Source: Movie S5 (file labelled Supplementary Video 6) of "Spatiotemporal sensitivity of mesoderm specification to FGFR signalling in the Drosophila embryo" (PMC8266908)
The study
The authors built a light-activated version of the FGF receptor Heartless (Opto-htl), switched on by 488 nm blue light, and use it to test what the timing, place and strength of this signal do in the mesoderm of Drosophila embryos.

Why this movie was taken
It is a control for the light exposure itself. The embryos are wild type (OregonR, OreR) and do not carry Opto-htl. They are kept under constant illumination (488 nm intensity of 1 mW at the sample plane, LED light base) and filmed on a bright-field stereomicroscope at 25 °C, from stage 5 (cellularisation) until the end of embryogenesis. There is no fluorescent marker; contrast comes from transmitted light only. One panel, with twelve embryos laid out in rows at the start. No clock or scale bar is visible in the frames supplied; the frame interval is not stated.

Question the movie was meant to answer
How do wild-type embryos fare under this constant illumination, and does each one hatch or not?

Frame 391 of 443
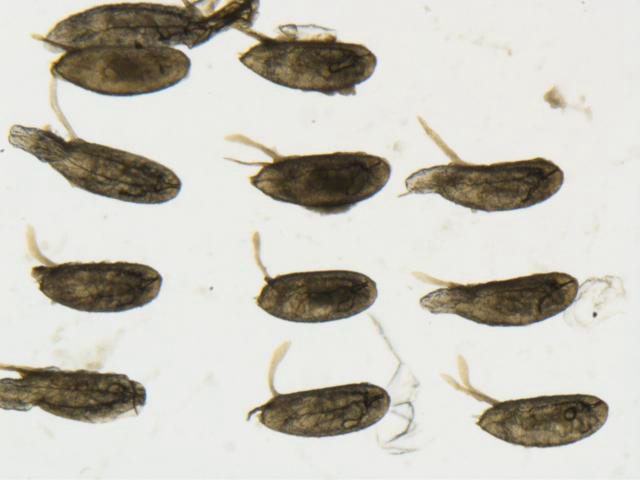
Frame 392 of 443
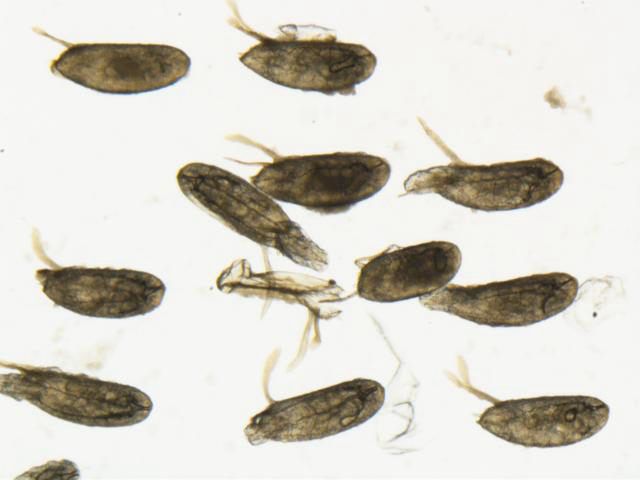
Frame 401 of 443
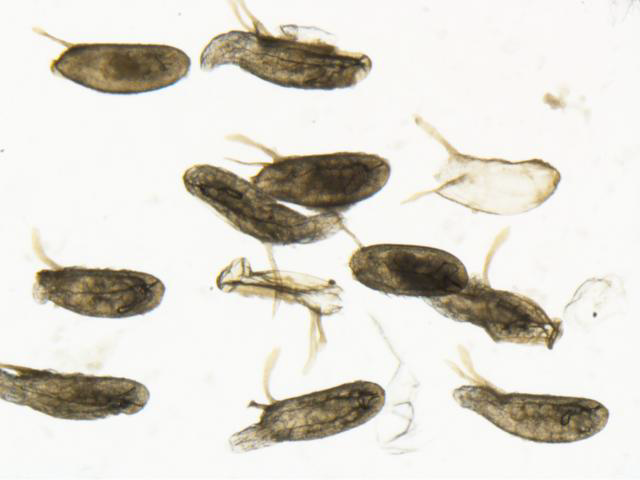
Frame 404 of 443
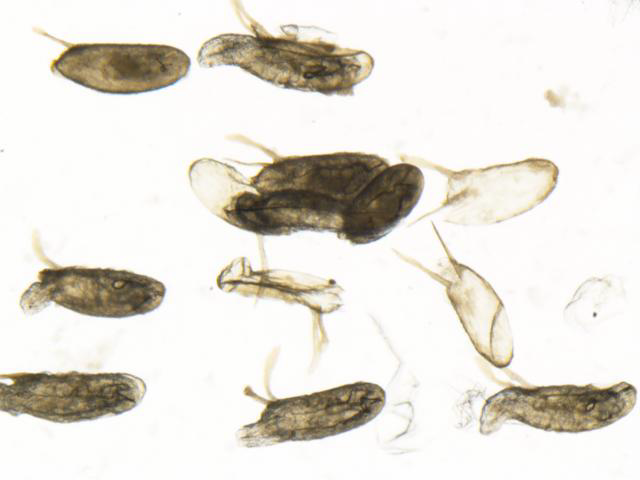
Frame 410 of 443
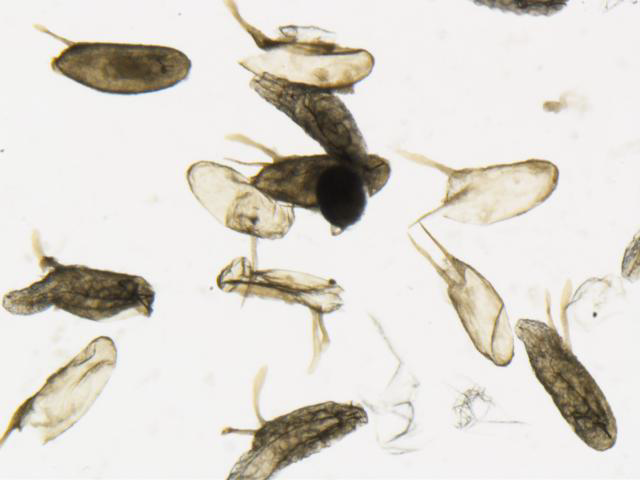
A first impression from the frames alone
Time from head emergence to full exit falls into two groups, fast and stalled. Seen: the second-row right, third-row right, bottom-left and second-row left larvae stay half-emerged for about 22 to 29 frames (heads out at 378-382, exits at 400-410). The bottom-middle and bottom-right larvae take about 20 to 24. The top-right, top-middle and second-row middle larvae take only about 2 to 8. Few or none fall between, although the third-row left exit is obscured. Several stalled heads withdraw and re-extend (393, 405-407). Established: Drosophila larvae avoid blue light, through Bolwig's organ and body-wall class IV neurons. Inference: an exposed head under constant 488 nm light may trigger repeated withdrawal, so light might affect hatching behaviour without affecting morphogenesis. Shell adhesion, body width or drying could also cause the stall. The fast top-right larva left with its shell attached, so a loose shell may be the difference. The dark companion movie uses another genotype, so it is not a clean comparison.

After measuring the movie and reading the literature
Fly larvae linger half-hatched under blue light
In the one blue-light control film, 7 of 10 hatching wild-type fly larvae stayed half out of the eggshell for 15 to 29 frames, while none of 13 larvae that could be timed in the paper's dark film took more than 8; the times do not form two clear groups, and the films differ in too many ways to say why.

What cannot be tested comes first: there is no film of wild-type embryos in the dark, so no cause can be assigned to light.

A Drosophila larva hatches by pushing its head through the front of the shell and crawling out. In this blue-light control, 10 of 12 embryos hatch. Seven of the ten stay half out for 15 to 29 frames and three leave in 2, 3 and 8. The slow exits reported by the first reader are therefore real. The two groups are not supported: the third-row left larva, thought obscured, takes 15 frames, the dip test gives p = 0.69 and the largest gap p = 0.43. With ten larvae these tests are weak.

The contrast with the dark film of Opto-htl embryos is clearer. None of 13 larvae that could be timed there takes more than 8 frames. The difference holds by rank (p = 0.0013), and with all five hidden larvae called long (p = 0.003 by rank, 0.05 by count). But this is one film per condition, scored once and not blind, and genotype and session differ as well as light.

The dark film runs at 3 minutes per frame. Embryos begin to move at about the same frame in both films (median 291.5 and 296.5), so a typical stall probably lasts about an hour (inference).

Several results bear on the cause. Heads stay out in most frames, with about one or two withdrawals noted per slow larva, which does not look like repeated shrinking from light, though brief ones would be missed. Larvae move more during the stall in 7 of 7 measured, so they are not paralysed. I favoured shell mechanics, since the fastest larvae leave folded shells. Measuring empty shells did not back this: size does not differ between films (width p = 0.58, area p = 0.94), and width does not significantly predict dwell here (p = 0.12) or in the dark (p = 0.75). Clipped outlines limit that test. Earlier head-out goes with longer stalls (p = 0.049), which points to maturity or batch, but not in the dark film.

The paper plots percentage hatched and says lit wild-type embryos hatch normally; figures 1, 3, 5, 6 and Supplementary Figs 1 and 4 show no exit times. Kuntz and Eisen already reported variable hatching and blamed assay conditions. What remains new is the timing of the exit.

Verdict: slow exits confirmed; two groups not supported; cause open (mechanics 45%, genotype or batch 20%, light 18%, contact 12%). OreR siblings on one stage in blue light and infrared would decide.

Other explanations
(1) Blue light slows exit: about 18%. For: dwell is longer in the lit film (median 20.5 against 2, p = 0.0013), 7 of 10 against 0 of 13 above 8 frames (Fisher p = 0.0005). The worst case, with all five untimed dark larvae called long, still gives p = 0.003 by rank and 0.05 by count. Scoring jitter of a few frames gives p no higher than 0.025. Against: one film per arm, so larvae are not independent replicates of the treatment; genotype, session, density and perhaps surface differ; 3 of 10 lit larvae leave in 2-8 frames; heads mostly stay out. Needed and impossible here: OreR in the dark.

(2) Genotype, batch or maturity: about 20%. For: earlier head-out goes with longer dwell (rho -0.63, p = 0.049). Against: n=10; not seen in the dark film (rho 0.20, p = 0.52); motion onset is alike.

(3) Contact with free larvae ends the stall: about 12%. For: all 7 slow exits fall at 400 or later, after the first free larva at 391. Against: second-row right bends and leaves with no clear push seen; contacts between frames are missed; the timing may be coincidence. No formal test was made.

(4) Frame interval or splice: under 5%. Motion onset argues against a large interval difference; a gap at 391/392 would lengthen early stalls.

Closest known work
PMC3998915 (Kuntz and Eisen; opened, passages), the nearest. Same: bright-field time-lapse of Drosophila to hatching; calls hatching highly variable, likely due to assay conditions after dechorionation. Differs: dechorionated, under oil; the passages read give no head-out-to-exit time and no blue-light test. What is left as new: the timing of the exit itself, and the contrast between the two films here.
PMC6007831 (opened, passages). Same: blue light on Drosophila eggs, hatching counted, delay considered. Differs: counts and mortality, no exit time.
PMC4128758 (opened, passages). Same: light damage judged by hatching. Differs: near-infrared imaging, no exit time.
PMC4786431 (abstract only, not opened): larval class IV neurons and blue light; not hatching.
PMC7225733 (abstract only, not opened): Drosophila ecdysis; not egg hatching.

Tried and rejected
- Two groups: not supported, low power.
- Shell collapse as the cause: the test came out against or null. A check, a first attempt, failed on segmentation; its dark-film correlation (area rho 0.62, p = 0.025) did not survive the better crops (rho 0.41, p = 0.17). A check's main-film crops cut embryos and shells, so its width rho of 0.89 and its main-against-dark p values are withdrawn in favour of a check.
- A check motion and the main-film onsets of a check used misplaced ROIs; replaced by a check, same direction.
- Paralysis: not supported, motion rises in 7 of 7.
- Repeated withdrawal from light: few seen; brief ones would be missed.
- Duplicate frames: none. 
- Lit Opto-htl film as a third arm: none of 20 hatch.

